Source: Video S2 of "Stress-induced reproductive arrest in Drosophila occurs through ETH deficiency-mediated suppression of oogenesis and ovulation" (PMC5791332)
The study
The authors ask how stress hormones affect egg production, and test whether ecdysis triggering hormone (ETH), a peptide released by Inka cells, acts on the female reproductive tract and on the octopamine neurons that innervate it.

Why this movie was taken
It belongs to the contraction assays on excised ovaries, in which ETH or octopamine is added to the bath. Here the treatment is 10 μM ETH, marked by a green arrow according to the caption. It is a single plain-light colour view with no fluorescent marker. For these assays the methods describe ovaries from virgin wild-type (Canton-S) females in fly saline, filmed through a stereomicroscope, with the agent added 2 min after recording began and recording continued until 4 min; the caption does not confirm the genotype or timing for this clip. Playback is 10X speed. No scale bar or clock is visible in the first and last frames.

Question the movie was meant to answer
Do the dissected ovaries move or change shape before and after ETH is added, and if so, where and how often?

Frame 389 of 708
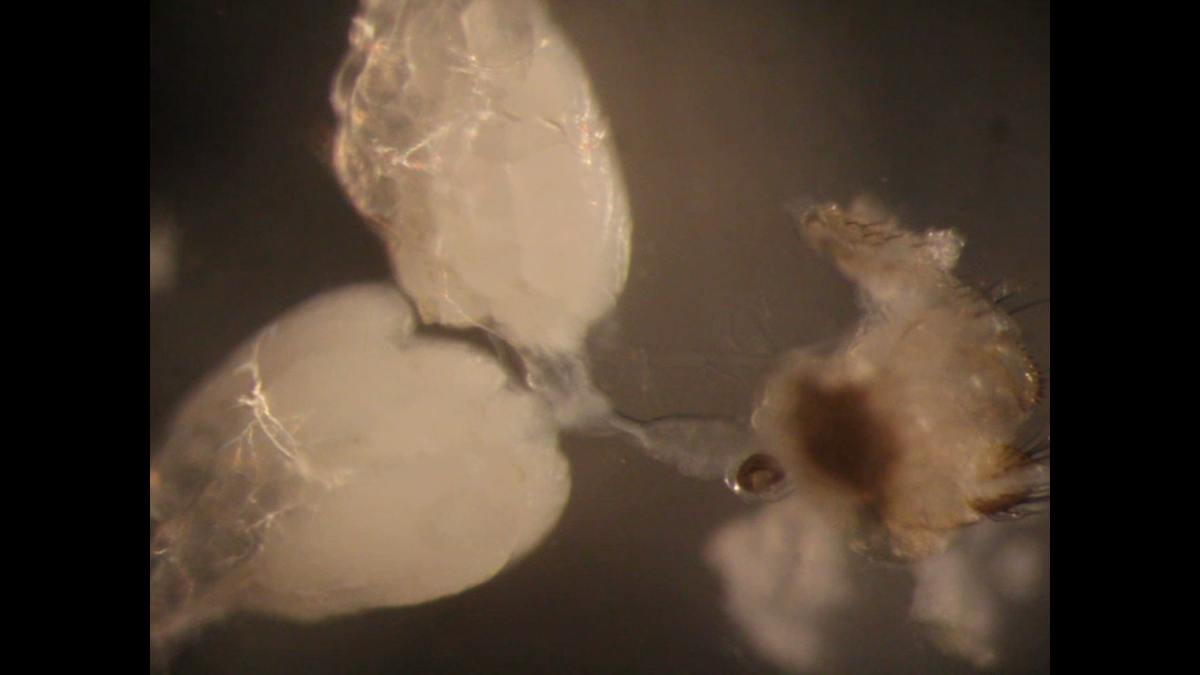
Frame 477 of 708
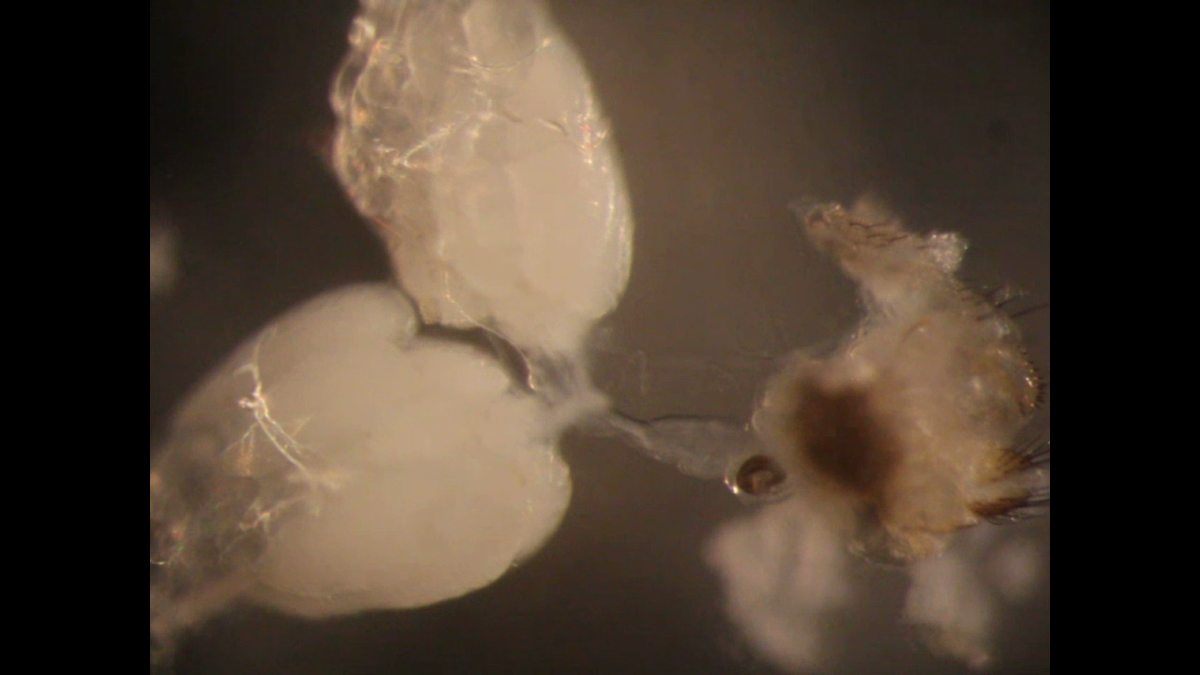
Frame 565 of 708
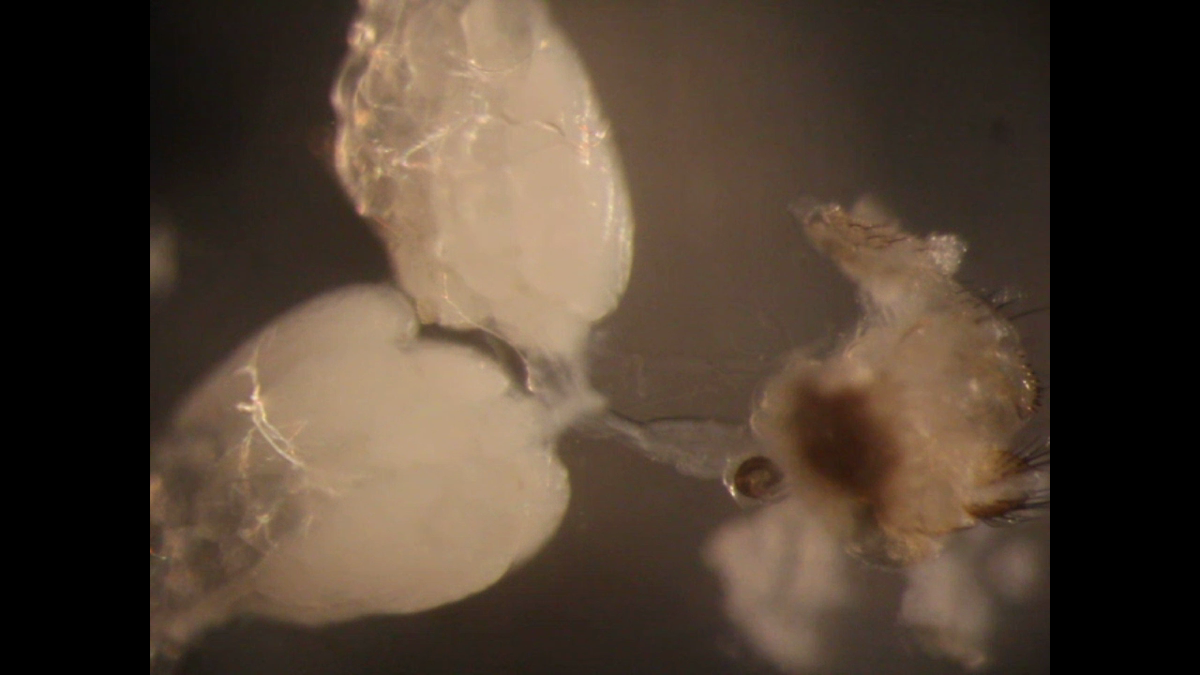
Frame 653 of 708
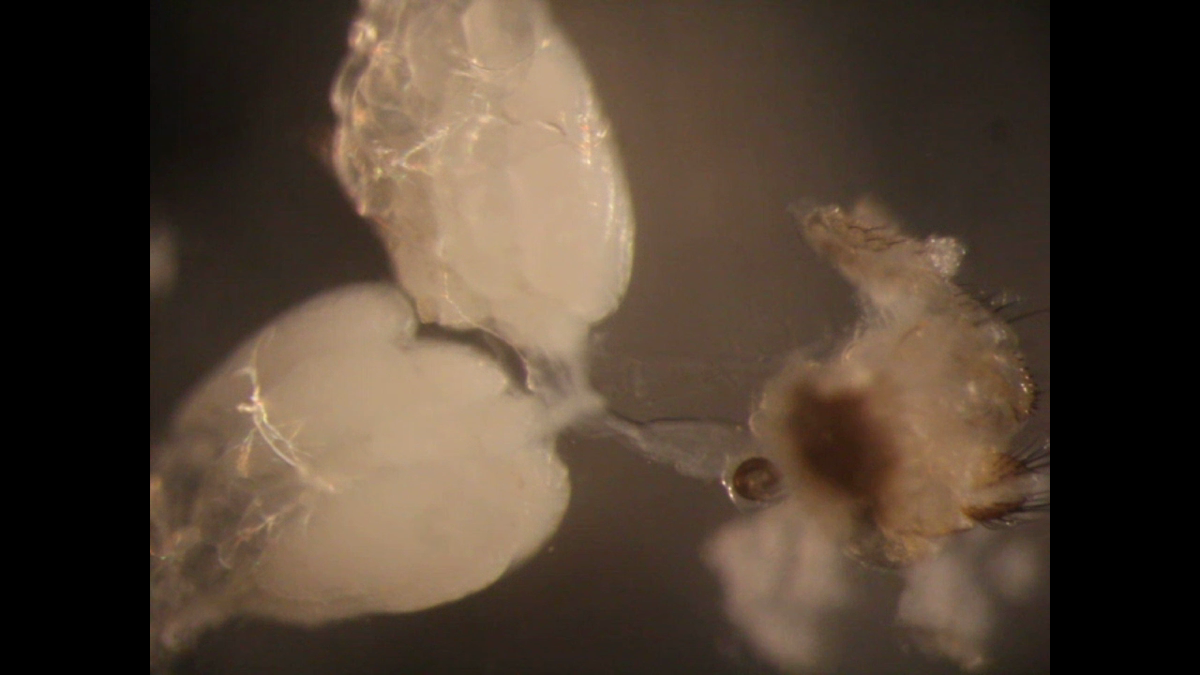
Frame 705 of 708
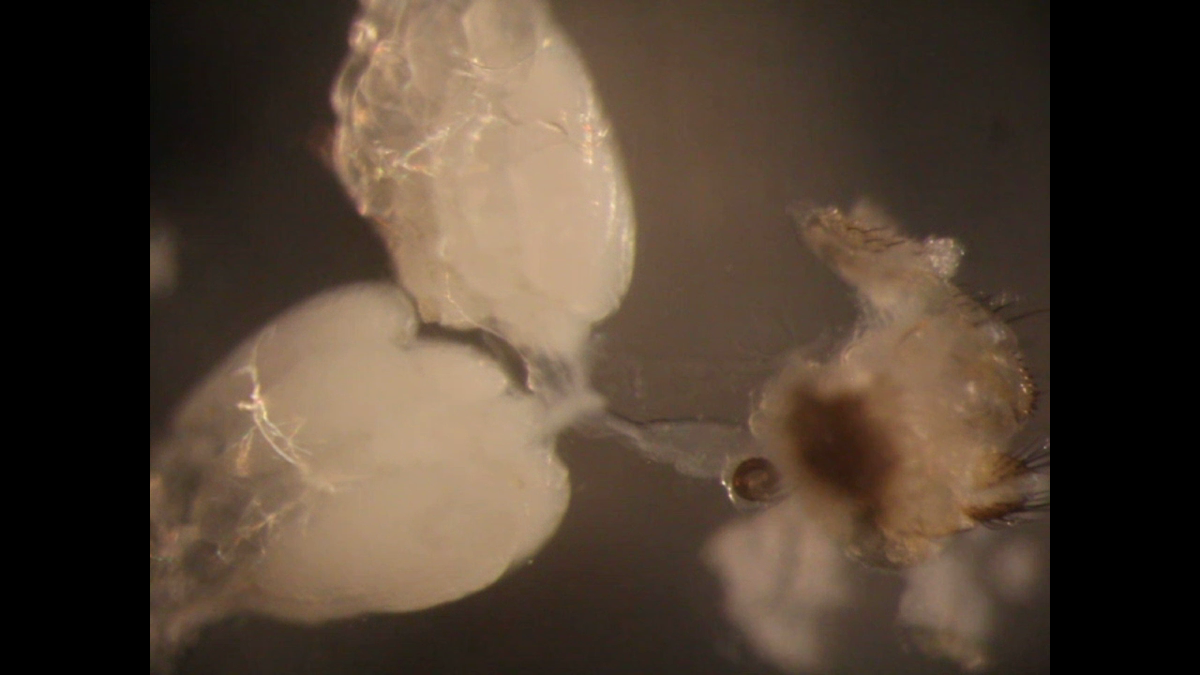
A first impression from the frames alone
Contractions of the off-axis ovary come closer together over the post-ETH period instead of switching on at a fixed rate. Seen: the events listed in the notes (frames 349, 441, 557, 603, 645, 665, then weaker ones at 683 and 701) are first about 90 to 115 frames apart, then about 45, then about 20. No decline in rate is seen before the clip ends. Late events are more frequent but weaker. Established: isolated fly ovaries can contract rhythmically on their own. Inference: drive to the sheath may build slowly, by peptide penetration, accumulating octopamine, or rising excitability of a myogenic pacemaker. Alternatives are a spontaneous bout warming up, or the weak late events being passive pulls from the partner ovary.

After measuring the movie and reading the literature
Ovary twitch speed-up depends on events chosen
After the hormone is added, one fly ovary seems to twitch closer and closer together, but the series mixes squeezes, tilts and movements shared with the other ovary and omits one clear event, and fuller or stricter event lists show no reliable speeding up.

Two needed controls are missing: saline addition, and a preparation with one ovary removed. Neither ETH nor passive pulling can therefore be tested directly.

The upper ovary is nearly still before ETH and active afterwards. All eight listed moments are real movements, and their intervals shorten from 92-116 to 18 frames (permutation p = 0.003). The question is whether they form one series.

After fitting whole-organ shift and rotation, the events fall into different kinds. Three (349, 557, 603) are almost the same local squeeze of the flank, with motion fields correlated at 0.91-0.94. One (441) is a smaller local twitch. Two (645, 665) are mainly rotations. Two (683, 701) are mainly sideways shifts while the other ovary moves more. At 701 the whole-ovary deformation does not exceed the pre-ETH maximum, although the flank value does slightly.

It would be tempting to say the trend rests on the last two events. It does not: without them p is still 0.033. What weakens it is consistency. A clear movement at 407 was omitted; adding it to the eight gives p = 0.06. That movement is also shared with the other ovary, so it should be treated like 683 and 701. Keeping only events with the partner still leaves five, p = 0.21. Taking every thresholded peak gives p = 0.20 for the whole ovary (12 peaks) and 0.22 for the flank (14 peaks). Small counts mean that a modest real acceleration remains possible.

Passive pulling at 683 and 701 is plausible but unproven. The partner's motion is larger, but it starts in the same or neighbouring frames, and is itself mostly rigid. Event 665 occurs with the partner still, so it is not a tug from it.

None of three other movies shows significant progressive shortening; only one used ETH, and the measure was crude. The OA plain-light and ETH calcium movies show bouts.

The paper plots contraction rate every 30 s (Fig. 2e): both controls rise before ETH; afterwards one is high at once and the other climbs, and both dip at the last point. It also mentions bursts. Middleton and colleagues described irregular, bursting rhythms in isolated fly ovaries and guarded against mechanical coupling.

I conclude, at about 65%, that the acceleration reflects which movements were counted in one ovary of one clip. Seen: the kinds of motion and the sensitivity to the event list. Untested: the cause of each movement and any role for ETH. Subtracting whole-organ motion before counting would be a sensible precaution.

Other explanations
1. Real gradual increase in drive (about 20%). For: listed eight p = 0.003, and 0.033 without the last two; slower oviduct calcium response to ETH than OA, about 105 against 40 s (Fig. 4g). Against: no significance in complete event lists; a full-sized squeeze already at 349; one Fig. 2e control is at its maximum by the first point after ETH, and both dip at the last.
2. Spontaneous or handling-related warm-up (about 15%). For: control rates rise before ETH in Fig. 2e. Against: upper ovary nearly still before addition here. Not testable without saline.
3. Separate question, are late weak events passive pulls from the partner? 683 and 701: plausible, about 60%, not shown. The partner moves more, but starts in the same or neighbouring kept frame; at 699 both ovaries are barely above noise (upper 0.62, lower 0.71 px), so the partner does not clearly lead. Its motion is also mostly rigid, so both ovaries may be carried by something else, including parts out of frame. 665: no, partner still. 645: both move, unresolved.
4. Camera or display artefact (<3%): background has no peaks at the events after the arrow fades. Pipetting at about 309-341 hides any earlier contraction, and 349 follows closely, though its field matches 557 and 603.

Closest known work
PMC1526757 (Middleton 2006; opened, passages) is nearest: isolated fly ovaries contract spontaneously (sheath 5.7/min, ovarioles 12.5/min), with bursting rhythms and variable wave paths; adjoining organs were removed to avoid mechanical coupling. Same: irregular, mixed movements and mechanical pull. Differs: OA raised amplitude, not frequency; no ETH; coupling described is spermatheca to tract.
PMC5791332 (source; opened): ETH raises mean rate, with time course. Differs: no intervals, no separation of movement types.
PMC10917510 (opened, passages): octopamine-receptor neurons drive lateral oviduct contractions, scored partly by ovary-ovary distance. Different tissue and stimulus.
Left as new: only the sorting of events by motion field in one clip, a methodological detail.

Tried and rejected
My earlier argument that the trend rests on 683 and 701 is withdrawn (p = 0.033 without them). My earlier 'partner-led' wording is withdrawn: onset does not resolve a leader. My earlier 'own-deforming' list is dropped because 407 is shared with the partner. Patch tracking first failed, rerun; it was noisy on the lower flank, so flow with a rigid fit was used. A parameter sweep returned nothing; one alternative setting gave broadly the same ranking. Lower-ovary noise is larger after ETH (quiet-gap total up to 1.20 px), so small partner movements are not interpreted.

